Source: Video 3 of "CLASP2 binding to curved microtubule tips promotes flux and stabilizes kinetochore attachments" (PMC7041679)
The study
The authors deplete CLASP1 and CLASP2 by RNAi in human U2OS cells, put back RNAi-resistant CLASP2γ, normal or with particular domains mutated, and test what each domain does in mitosis.

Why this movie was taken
It is one of a live-imaging series comparing untreated, depleted and rescued cells. This cell, depleted of both CLASPs, expresses the 2ea-3eeaa mutant, altered in the TOG2 and TOG3 domains (designed to disrupt binding to curved microtubule protofilaments). Left panel, merge: mRFP-CLASP2γ 2ea-3eeaa in red, H2B-GFP (chromosomes) in green, microtubules stained with 20 nM SiR-tubulin in magenta. Right panel: H2B-GFP alone, in white. The line also carries photoactivatable GFP–α-tubulin. Spinning-disk confocal, 11 planes 1 µm apart, one time point every 2 min; the printed clock is hours:minutes, 00:00 to 01:24. No scale bar is visible in the frames supplied.

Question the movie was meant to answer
How do the chromosomes behave during mitosis, and how long does each stage take, in a CLASP-depleted cell carrying this mutant?

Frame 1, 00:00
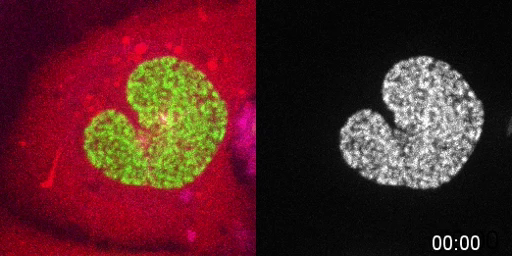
The spindle that will divide these chromosomes is built from microtubules, whose plus ends attach to kinetochores. There they must stay attached while gaining and losing tubulin. CLASPs normally help at these ends: in other work their TOG2 domain is essential for preventing the switch from growth to shrinkage and TOG3 mildly aids regrowth [PMC6035287], and U2OS cells lacking CLASP1 and CLASP2 assemble short, rounded spindles, with poleward flux slowed when CLASP2 is missing [PMC4265759]. Here the only intended CLASP is a mutant whose TOG2 and TOG3 domains should no longer engage curved protofilaments, so the movie tests whether chromosomes can congress, satisfy the checkpoint and separate on time without that activity.

The cell has not yet entered prometaphase. H2B marks one sharply bounded nucleus, and CLASP2γ signal over it is about a fifth lower than in the cytoplasm around it, so the nuclear envelope is still a working barrier. Chromatin is coarsely granular rather than resolved into separate chromosomes, consistent with late G2 or the start of prophase. A deep cleft folds the nucleus, and two small foci at and beyond its inner end carry both CLASP2γ and SiR-tubulin. They are probably the duplicated centrosomes, already apart and nucleating microtubules that may indent the envelope. A lobed nucleus left by an earlier faulty division is also possible. No spindle is visible yet.

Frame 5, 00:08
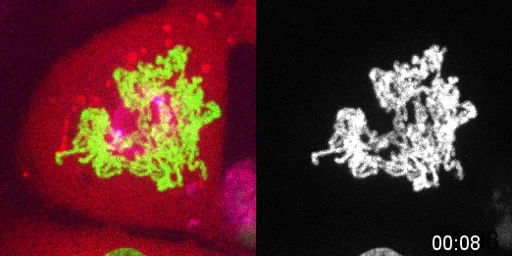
The cell separates its centrosomes, completes chromosome condensation and enters prometaphase. The two tubulin-rich foci move steadily apart while the nucleus is still whole, about 75% farther by 00:06 than at 00:00, which marks them as centrosomes sliding along the envelope, a step normally driven by Eg5 and dynein. Chromatin coarsens slowly until 00:04, then resolves into threads by 00:06.

The envelope probably broke down between about 00:04 and 00:06: CLASP2γ signal over the nucleus stays near 77% of the cytoplasmic level until 00:04 and rises to about 95% by 00:06, although the chromosomes still keep the nuclear outline. By 00:08 that outline is lost and chromosome arms jut into the cytoplasm. Condensin-driven compaction and Cdk1-driven lamina disassembly normally underlie these steps.

Both asters brighten sharply in SiR-tubulin once they have access to the chromosomes, so microtubule nucleation at the poles and early centrosome separation do not visibly depend on normal TOG2 and TOG3 activity. Chromosomes have bunched around the asters with arms trailing outward, as expected if kinetochores are being captured and pulled poleward while arms are pushed away. Kinetochores are unlabelled, so attachment is inferred. No metaphase plate has formed, which is normal this early.

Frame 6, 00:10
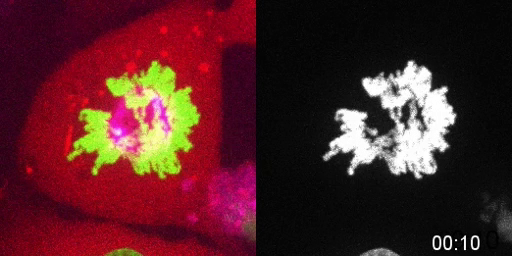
The cell is gathering its chromosomes around the young spindle. Over two minutes the scattered chromosomes draw inward into a tighter, incomplete ring around the two asters, the area they cover falls by about a quarter, and the trailing arms and loops seen at 00:08 shorten into a compact fringe pointing outward. SiR-tubulin signal strengthens around both asters and now spreads between the chromosomes, so microtubules are probably being added and can reach more kinetochores.

Two processes could move the chromosomes inward. In other U2OS cells, an actomyosin network left around the former nucleus contracts in the first eight minutes after envelope breakdown and shrinks the chromosome volume largely without microtubules [PMC6634967], which fits this timing and the all-round inward movement. Dynein-driven poleward transport probably adds to it, with chromokinesins holding the arms outward. Actin is unlabelled here, so the shares cannot be separated. H2B brightens mainly as chromosomes pack closer, perhaps with further condensation.

The centrosomes, which moved apart before breakdown, now hold their spacing, and no plate has formed. Early gathering therefore proceeds without normal TOG2 and TOG3 activity, although alignment is still untested.

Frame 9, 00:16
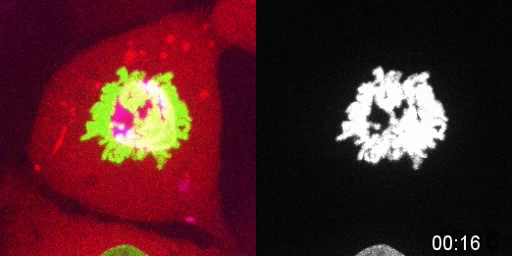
The chromosomes close into a wheel-like prometaphase ring around the forming spindle. The gap left at 00:10 narrows steadily, is almost a slit at 00:14 and has gone by 00:16, as chromosomes on either side converge. Many arms now point outward as distinct hairpins, as expected if centromeres are drawn toward the spindle while chromokinesins push the arms out. In other human cells, such a ring exposes kinetochores to microtubules from both poles and speeds biorientation.

SiR-tubulin foci lie inside the ring, and one of them has moved toward its edge by 00:16, lengthening the distance between them by about a fifth since 00:10. The poles are therefore resuming the separation that paused after envelope breakdown. A small H2B-channel spot beside the other focus could be a pole-proximal chromosome, or GFP-tubulin at the pole. The cell's broad edge retracts, consistent with mitotic rounding.

There is still no plate about 10–12 minutes after probable envelope breakdown, too early to call a delay, although the study's untreated companion cell already has a rough plate about 8–10 minutes after its nuclear outline is lost. Ring formation evidently tolerates this mutant.

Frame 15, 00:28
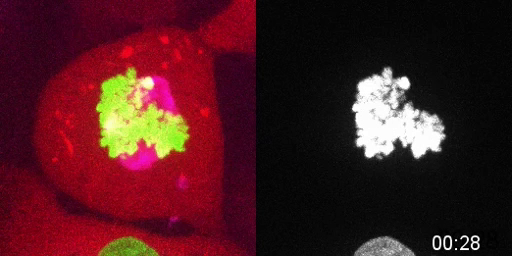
The cell converts its ring into a spindle, but one with an extra aster. The two original SiR-tubulin-rich poles move to opposite sides of the chromosomes by about 00:22, probably driven by Eg5 sliding antiparallel microtubules. From 00:22 a third tubulin-rich focus appears on the flank of the chromosome mass; by 00:26 it is about as bright as the main poles, and by 00:28 microtubules fan from it into the chromosomes. It first emerges nearer one main pole and moves farther from it by 00:26, so that pole may have split; an extra centrosome coming into view is also possible, as centrosomes are unlabelled. Pulling by kinetochore fibres on weak poles would favour splitting.

The ring's centre fills, and by 00:26 chromosomes lie between the poles, but not in a straight plate. They form a bent, branched mass, bowed around one half-spindle and notched at the other main pole by 00:28, as expected when kinetochores are shared among three asters. A bright H2B body beside one pole is probably an uncongressed chromosome.

The outer edges of the two main poles stay about as far apart after 00:22, which alone says little about tubulin addition at kinetochores. Roughly 23 minutes after probable breakdown the cell has no plate and no anaphase.

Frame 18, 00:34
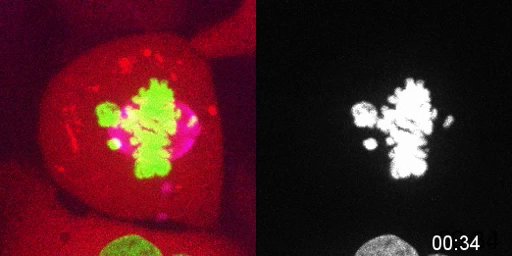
The cell draws its three asters into two and gathers most chromosomes into a metaphase-like plate, but strands several near the poles. The third tubulin focus and the neighbouring main pole approach each other, closing more than a quarter of the gap between 00:30 and 00:34, and both now sit on the same side of the chromosomes, opposite the remaining pole. As they do so, the bent mass straightens and narrows and the plate turns by about 40° in four minutes, mostly after 00:32. Pole clustering therefore probably explains much of the apparent spindle rotation. HSET and dynein normally crosslink and focus such poles, and cortical dynein pulling on astral microtubules may help turn the axis.

A rounded chromosome cluster and a smaller body separate from the main mass by 00:32 and stay outside the merging pole. The body suspected of failing to congress stays with the opposite pole. These chromosomes are probably syntelic, monotelic or laterally attached, and some may have faced an aster that no longer stands alone; CENP-E normally carries such stragglers to the plate.

Unaligned chromosomes should keep the checkpoint active, and no sister separation is visible about 29 minutes after probable envelope breakdown. The wild-type-rescued companion cell enters anaphase at about this stage.

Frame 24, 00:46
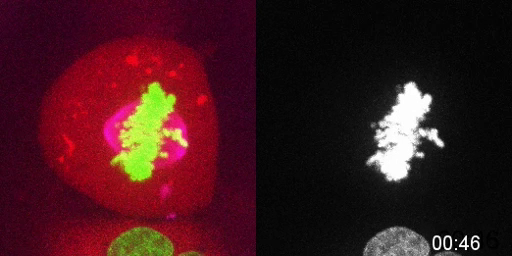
The cell finishes merging its split pole and recovers most of its stranded chromosomes, but still cannot complete the plate. The two tubulin foci on one side close to about half their 00:30 separation by 00:40 and then form the ends of one broad pole, leaving a bipolar spindle. In other cancer cells, such coalescence of transiently multipolar spindles rescues bipolar division but leaves merotelic attachments behind [PMC2719800].

The polar cluster on that side opens into separate chromosomes by 00:36, and these and their smaller neighbour move inward to merge with the plate's flank by about 00:40. This speed fits CENP-E-driven transport along spindle microtubules, followed by biorientation once Aurora B has released faulty attachments. Congression therefore does not strictly require normal TOG2 and TOG3 activity.

At the opposite pole, at least one elongated chromosome approaches the plate around 00:38 yet remains outlying, with its far end still near the pole at 00:46. The plate stays ragged and tilts again after 00:42, suggesting that attachments and spindle position remain unsettled.

About 40 minutes after probable envelope breakdown there is no anaphase, against roughly 16 minutes from breakdown to anaphase in the study's untreated cell and 28 in its wild-type-rescued cell. Unattached kinetochores on the outlier probably sustain the checkpoint.

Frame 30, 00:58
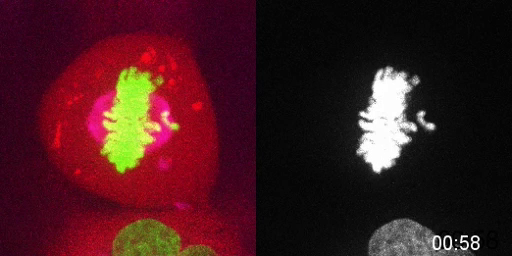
The cell remains arrested in a metaphase-like state, about 53 minutes after probable envelope breakdown, with one chromosome still uncongressed. That chromosome separates clearly from the plate by 00:48, then moves about a quarter farther from the plate's centre between 00:50 and 00:54, until its outer end reaches past the edge of the tubulin-rich pole. From 00:54 it bends, its convex side facing the plate, so force along it is changing, but it makes no lasting progress inward. A syntelic or monotelic attachment, held at the pole, would explain this; its kinetochores probably sustain the checkpoint.

On the opposite flank, a small chromosome drifts poleward at 00:50–00:52 and is no longer separate by 00:54, probably having rejoined the plate, so alignment on that side is not yet stable. Although the plate looks tighter at 00:50, chromosomes project from both flanks by 00:58, and it rocks back and forth by about 10°.

The spindle is about 0.8 times as long as its plate is wide. The untreated and wild-type-rescued companion cells have nearly the same proportions (0.76–0.83), so a short spindle is not an obvious defect here, and poor tubulin addition at kinetochores cannot be read from its shape. No sister sets separate.

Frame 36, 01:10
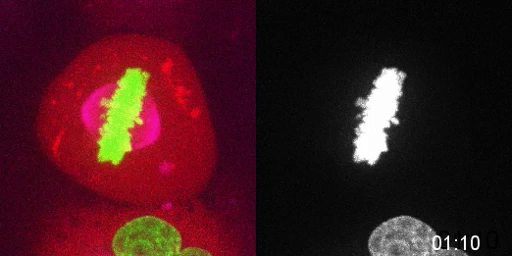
The cell finally brings its last stranded chromosome to the plate and completes visible alignment, about an hour after probable envelope breakdown. The chromosome unbends into a rod by 01:00, one end toward the plate, touches the plate's edge by 01:02, sinks in by 01:04 and is no longer distinct by 01:06. After a long stall, such quick entry suggests a change in attachment: Aurora B probably released a faulty one, and CENP-E transport or a new link to the far pole then drew it in. So its attachment was correctable, and the mutant cell is slow rather than unable to congress.

The plate narrows and its flanks smooth by 01:10, though small projections still come and go, probably arms or oscillating chromosomes. The spindle shortens by only about 5% as the plate tightens and keeps proportions like those of the wild-type-rescued and untreated companion cells.

Sisters have not separated. With the visible outlier gone, the checkpoint may now be going silent; in the untreated companion cell, anaphase follows a compact plate within about 6–8 minutes.

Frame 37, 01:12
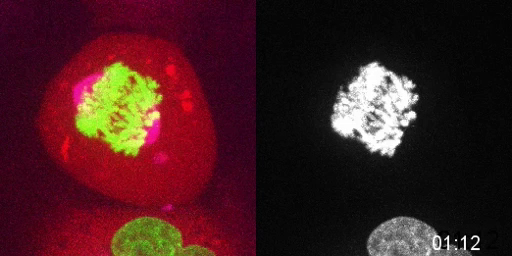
The cell has most likely entered anaphase, about 66 minutes after probable envelope breakdown; the study's untreated and wild-type-rescued cells took about 16 and 28 minutes, and its CLASP-depleted cell a little over an hour. Within two minutes the compact plate opens to roughly twice its width along the spindle axis, and the chromatin now reaches towards both tubulin-rich poles. Gaps appear inside it, with strands running roughly along the axis. This fits APC/C-activated separase cutting cohesin, so that kinetochore microtubules pull sisters poleward while their arms trail behind.

A plate tipping towards face-on would also look broader, but that should bring the projected poles closer together. Instead they move about a fifth farther apart, so spindle elongation has probably begun as well. Two clean sister sets are not yet resolved, and the strands could be trailing arms or lagging chromatids.

The last visible outlier merged only about six minutes ago, so the checkpoint apparently held until alignment and then released promptly. Without normal TOG2 and TOG3 activity, the main delay therefore lies in congression. So short a metaphase also leaves late-aligning chromosomes little time to biorient, which in other cancer cells raises the risk of lagging [PMC6359495].

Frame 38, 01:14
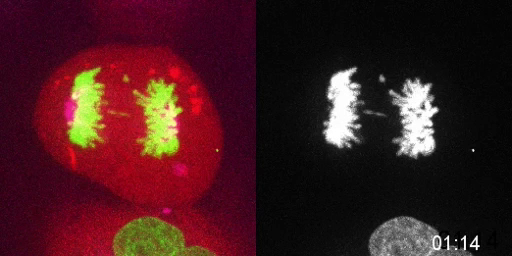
The cell has now separated its sister chromatids, confirming that the widening at 01:12 was anaphase. Two similarly sized chromosome sets lie on opposite sides of a nearly clear midzone, with many arms trailing inward, as expected when kinetochores lead. Each set sits against its tubulin-rich pole, consistent with anaphase A, in which kinetochore microtubules shorten. The poles are about a quarter farther apart than two minutes ago and nearly half again as far apart as in metaphase, so anaphase B is under way, probably through antiparallel sliding and cortical pulling, although loss of tilt could add to the measured distance. Rapid separation therefore does not require normal TOG2 and TOG3 activity.

Segregation is not entirely clean. A small H2B-positive body, about midway between the sets, and a thin thread along the spindle axis remain behind. The thread may be a stretched, merotelically attached chromatid or the remnant of a bridge; the body could be a lagging chromatid or a fragment. Merotely is plausible after a three-aster prometaphase that later merged into two poles, a known source of such attachments in other cancer cells [PMC2719800], and the checkpoint does not reliably detect it. No cleavage furrow is evident.

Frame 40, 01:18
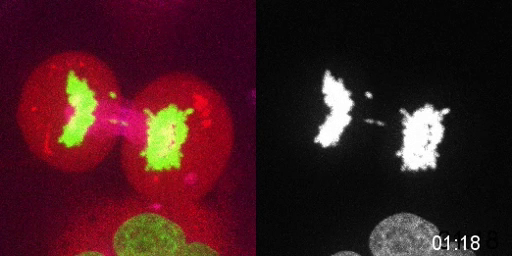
The cell begins cytokinesis while finishing anaphase. The cortex furrows between the chromosome sets by 01:16, about four minutes after anaphase was first seen, and leaves only a narrow neck by 01:18. RhoA-driven actomyosin contraction, positioned by Ect2 and the central spindle, is the likely cause. SiR-tubulin roughly doubles in the neck after 01:16, consistent with antiparallel bundles being built and compacted as the furrow closes. Normal TOG2 and TOG3 activity is therefore not essential for these steps.

The sets separate further mostly before 01:16, as the division axis swings slightly, then hold their spacing. Most trailing arms retract into compact masses, though a few still project from one set, and the other curves around its pole.

The H2B body, midway between the sets at 01:14, moves toward one of them by 01:18, as a lagging chromatid drawn poleward would, although the closing furrow could also carry it. The thread resolves into two end-to-end rods in the midzone. They do not lengthen as the sets part, which weakens the stretched-bridge idea. Unseparated lagging sisters, merotelic chromatids or acentric fragments remain possible, and they risk forming micronuclei or obstructing abscission.

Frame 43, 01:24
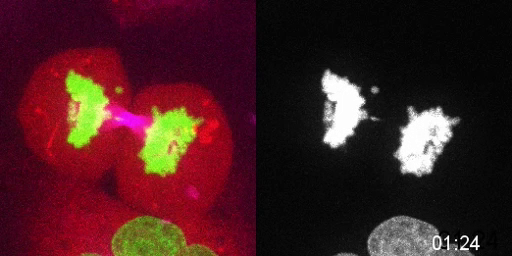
The cell enters telophase and compacts its central spindle into a dense intercellular bridge. SiR-tubulin, still broad through the neck at 01:18, concentrates into a bright bundle by 01:20 and remains there at 01:24, while signal at the poles fades. PRC1 and centralspindlin normally bundle these microtubules as the contractile ring closes. The bundle's brief loss at 01:22 coincides with defocused neighbouring nuclei, so it is probably a focal shift, not disassembly.

That different focal view shows one chromosome set curving as a bowl around its pole. The sets gain no further distance, and their uneven edges and strong H2B signal give no sign of smooth, decondensed nuclei. The daughters' outlines become less round, perhaps as they begin to respread.

One midzone rod probably joins the nearby set; the other remains at the bridge entrance. The separate body stays in that same daughter, rounder and dimmer, and could become a micronucleus. Abscission is not seen. Overall, the mutant cell reaches cytokinesis, but after about 66 minutes from probable envelope breakdown to anaphase and with imperfect segregation.

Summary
Mitosis depends on kinetochores holding onto growing and shrinking microtubule ends while the checkpoint waits for proper attachment. This cell separated its centrosomes and condensed its chromosomes by 00:06, and CLASP2γ entering the nuclear space places envelope breakdown between about 00:04 and 00:06. Chromosomes gathered around two asters and closed into a ring by 00:16. The poles reached opposite sides by about 00:22, but a third aster then appeared, and chromosomes formed a branched mass until that aster merged with a neighbouring pole between about 00:30 and 00:40. A ragged plate formed by 00:34 with several chromosomes stranded near the poles. Most merged by about 00:40, but one stayed outside until 01:02–01:06.

Anaphase began between 01:10 and 01:12, soon after visible alignment. Sister sets were distinct at 01:14, furrowing was visible by 01:16, and a dense microtubule bridge was present at 01:24. Little chromosome decondensation was visible by then, and abscission was not seen. A small H2B body and midzone chromatin remained, so segregation was probably imperfect.

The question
The movie answers this clearly for one cell, but only partly for the mutant. Chromosomes formed a ring (00:16), aligned incompletely (00:34–00:58), completed visible alignment (01:06–01:10) and separated (01:12–01:14). From probable envelope breakdown, alignment took about 61 minutes and anaphase onset about 66; only about 2–6 minutes passed between alignment and anaphase. Visible furrowing followed within about four to six minutes of anaphase. The delay therefore lies in congression, probably with the checkpoint holding.

In the study's companion movies, breakdown to anaphase took about 16 minutes in an untreated cell, 28 in a wild-type-rescued cell and a little over an hour in a CLASP-depleted one. The mutant cell thus resembles the depleted cell, which fits a failure to restore timing, but each condition is one cell. Its metaphase spindle was about 0.8 times as long as its plate is wide, as in the untreated and rescued cells, so these frames do not show a shortened spindle.

Frames are two minutes apart, and neither kinetochores nor checkpoint proteins are labelled. More cells per condition are needed to assign the delay to TOG2 and TOG3.

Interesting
1. A third tubulin focus appeared at 00:22–00:26 and merged into a neighbouring pole by about 00:40; I am fairly confident of this, less so of its origin. A split pole or an extra centrosome is possible. Label centrin and pericentrin, and count transient three-aster spindles in each rescue line.

2. The last outlier stalled for about 20 minutes, bent beside the pole, then joined the plate within about 6 minutes. It probably exchanged a faulty attachment for a correct one; I am moderately confident. Label kinetochores, Mad2 and CENP-E, and inhibit Aurora B or CENP-E during the stall.

3. An H2B body and a midzone rod persisted after apparent alignment (01:14–01:24). Merotelic lagging chromatids are plausible, since pole merging [PMC2719800] and late alignment [PMC6359495] both promote lagging in other cancer cells; acentric fragments are also possible, and confidence in the cause is low. Score CENP-A and DNA damage markers, and follow the daughters for micronuclei.

4. A thin mRFP-rich rod persisted near the cell edge almost throughout and passed to one daughter, without obvious tubulin signal. It could be a mutant CLASP2γ assembly or mRFP retained in a tubular lysosome. Test with LysoTracker, CLASP2 antibody and mRFP alone.

